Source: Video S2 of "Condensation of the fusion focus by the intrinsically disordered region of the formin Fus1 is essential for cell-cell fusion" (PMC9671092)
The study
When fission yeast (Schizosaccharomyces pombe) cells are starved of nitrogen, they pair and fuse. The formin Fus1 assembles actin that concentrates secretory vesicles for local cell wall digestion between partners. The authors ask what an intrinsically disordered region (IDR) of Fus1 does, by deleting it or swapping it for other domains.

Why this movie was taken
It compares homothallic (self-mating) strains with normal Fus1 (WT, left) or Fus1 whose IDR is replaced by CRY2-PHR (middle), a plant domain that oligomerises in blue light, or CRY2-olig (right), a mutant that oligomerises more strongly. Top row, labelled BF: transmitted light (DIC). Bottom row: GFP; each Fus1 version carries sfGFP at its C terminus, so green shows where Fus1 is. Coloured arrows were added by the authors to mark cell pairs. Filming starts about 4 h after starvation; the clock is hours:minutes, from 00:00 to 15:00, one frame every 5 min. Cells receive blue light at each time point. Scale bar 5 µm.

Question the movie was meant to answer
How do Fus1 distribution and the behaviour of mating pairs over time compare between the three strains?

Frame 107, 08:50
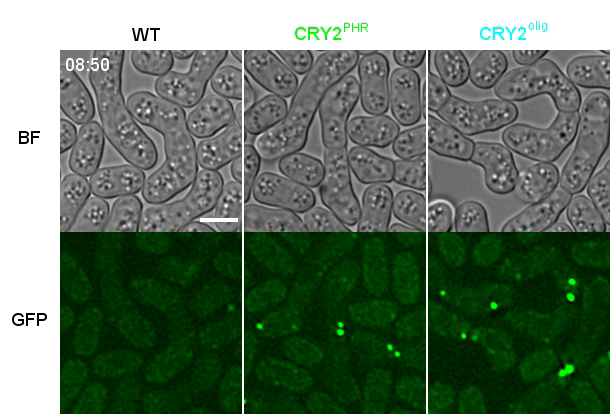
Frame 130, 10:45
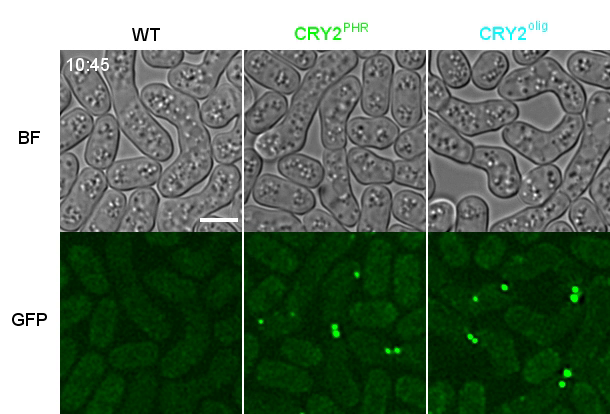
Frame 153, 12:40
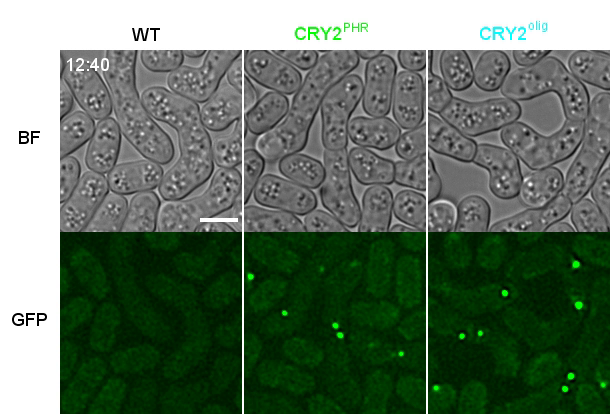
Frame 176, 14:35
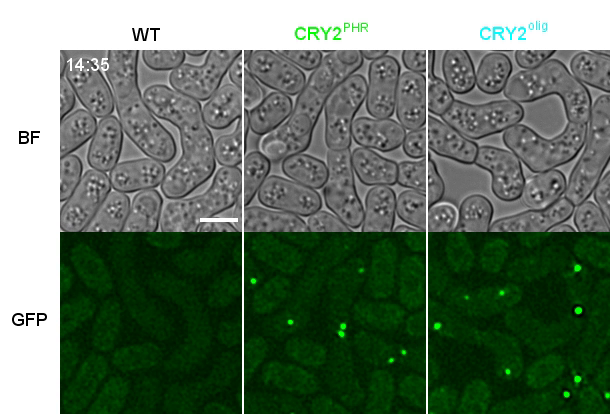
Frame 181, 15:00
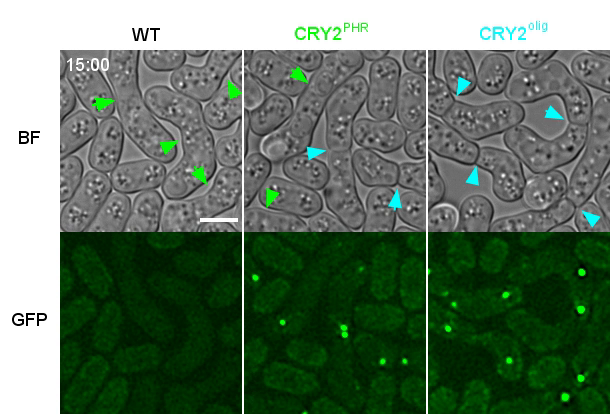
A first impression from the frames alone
A PHR focus seems to be replaced at the wall while the displaced old one fades. Seen: one dot moves away from its partner's from about 11:05 and dims by 12:25. At 12:50 a faint remnant is still distant while a small new dot lies beside the partner's dot at the contact, and by 13:15 two similar dots flank the contact. Inference: the focus may be rebuilt at the contact by local recruitment while the old one dissolves, rather than travelling back. CRY2-olig clusters at this stage more often stay compact while they move. That would be a qualitative difference, turnover versus relocation, and may relate to the partial rescue by PHR.

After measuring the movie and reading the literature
Stray Fus1 cluster returned; small second spot formed
In one unfused yeast pair the strayed Fus1 cluster most likely travelled back to the contact instead of dissolving, and while it was away a weak second Fus1 spot sat at the contact; new signal at a vacated contact was seen in only 2 of 4 cells that could be scored.

What could not be tested comes first: without photoconversion, fast z-stacks or unclipped intensities, neither the identity of the clusters nor the source of the new spot can be proved. The reader proposed that in one CRY2-PHR pair a strayed Fus1 focus dissolved while a new one was built at the wall, and that olig clusters behave differently.

The small wall spot is real. It lies on the left face of the contact in most of frames 148-157. Signal there is a median 46 above cytoplasm in frames 145-156 and 14 in two other periods when the main dot is away. A mirror window is flat, and the 99th percentile of random windows is 27, so the first frames (146-147) are within noise. The spot appeared in 1 of this cell's 2 late away periods.

The replacement is not what the frames favour. The old cluster drops at frame 146, recovers at 150, dims again, then approaches the wall in frames 155-159, with both dots visible until 157 and one bright dot from 158. It leaves and comes back once more. Its dimness at 157 leaves a hand-over possible. Axial movement is the likeliest cause of dimming: the movie is a z-sweep and the same dot once dimmed and recovered within 5 min near the wall. Width fits did not confirm it.

The proposed PHR/olig contrast fails as stated. In one olig cell contact signal rises from 23 to 132 between frames 150 and 170 and falls to 3 at 172 as a dot appears inside; a non-mating cell stays at 8-36. But two other olig cells, emptied at their contact for 80 min, show nothing. So new signal at a vacated contact was clear in 2 of 4 scored cells (1 PHR, 1 of 3 olig); no claim is made for either strain. Also against a simple recruitment story, the olig cell's big dot dimmed as the contact spot grew (rho -0.53), which might mean exchange; the PHR cell showed no such link. Post hoc, two PHR cells' clusters returned and four olig cells' had not by the end of filming.

The paper reports detachment, not return or refilling. Its FRAP half-times are close, 24.9 and 26.5 s. Unstable dots before focus maturation and detached foci are known for Myo52, and merging of synthetic condensates is ordinary. What remains is a small lead about contacts that can refill after losing their focus, from two cells in one movie.

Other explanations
1. True replacement (old dissolves, new grows): about 0.15. For: old dot faint for much of about 45 min and dim at 157. Against: it brightens and approaches in 155-156 while the new dot stays weak (I 668-985), and the bright dot at 158 continues the old track.
2. Wall dot is a halo or spill-over from the partner's clipped dot: about 0.05. Against: dark gap between them, fixed while the partner moves at 157, no mirror copy, absent in matched periods.
3. Wall dot is a fragment or material passed from the old cluster, not fresh recruitment: about 0.2, as an origin compatible with return. The signal rises from about frame 145, just when the old dot dims; no dot was seen crossing, but sampling is 5 min.
4. Faint remnant in another cell: under 0.05; it lies inside the left cell's DIC outline.
PHR turnover versus olig relocation: not supported as stated. One olig cell shows new contact signal: 23 above cytoplasm at frame 150, 132 at 170, 3 at 172 as a dot appears inside the cell; a non-mating cell stays at 8-36. A different contrast may exist, in the reverse sense: PHR dots came back (right-pair left cell; centre-pair upper cell away at 155-156, back at 164), whereas four olig cells' strayed main dots had not returned by the end. This is post hoc, tiny and cut off by the end of filming.

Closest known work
Nearest: PMC9671092 (source, opened): detachment of CRY2 foci in unfused pairs is the same; left as new are return of one cluster and weak new signal at a vacated contact in 2 of 4 cells.
PMC5409535 (opened, passages): wild-type multiple unstable Myo52 dots before a single focus forms, and foci often detached from the tip in acp2-delta. Same: extra dots and detachment at mating sites. Different: Myo52, no CRY2, before maturation.
PMC10104779 (opened, passages): synthetic optogenetic condensates nucleate and merge on collision. Different: nuclear, mammalian.
PMC7565336 (opened, passages): CRY2 with Cdc42 at the fission yeast cortex; no Fus1.
PMC5482817 (search listing only): CRY2 clustering tool.

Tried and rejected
Halo artefact: rejected by mirror and matched periods. Neighbouring cell: rejected by DIC outline. Repeated frames: none, differences 6.4-7.7 over frames 126-181. Global defocus or bleaching: rejected, the partner dot stayed bright. Gaussian widths for defocus: uninformative. Mass conservation at merging: impossible, dots clipped. First contact window for the lower olig pair missed the wall and was redone. Not scored: upper-right olig contact, diffuse glow too near the partner's clipped dot; lower-right olig contact and PHR centre contact, where dots stayed close or were far away for only 2 frames. A general rule of renewed recruitment at all contacts was dropped after a check.

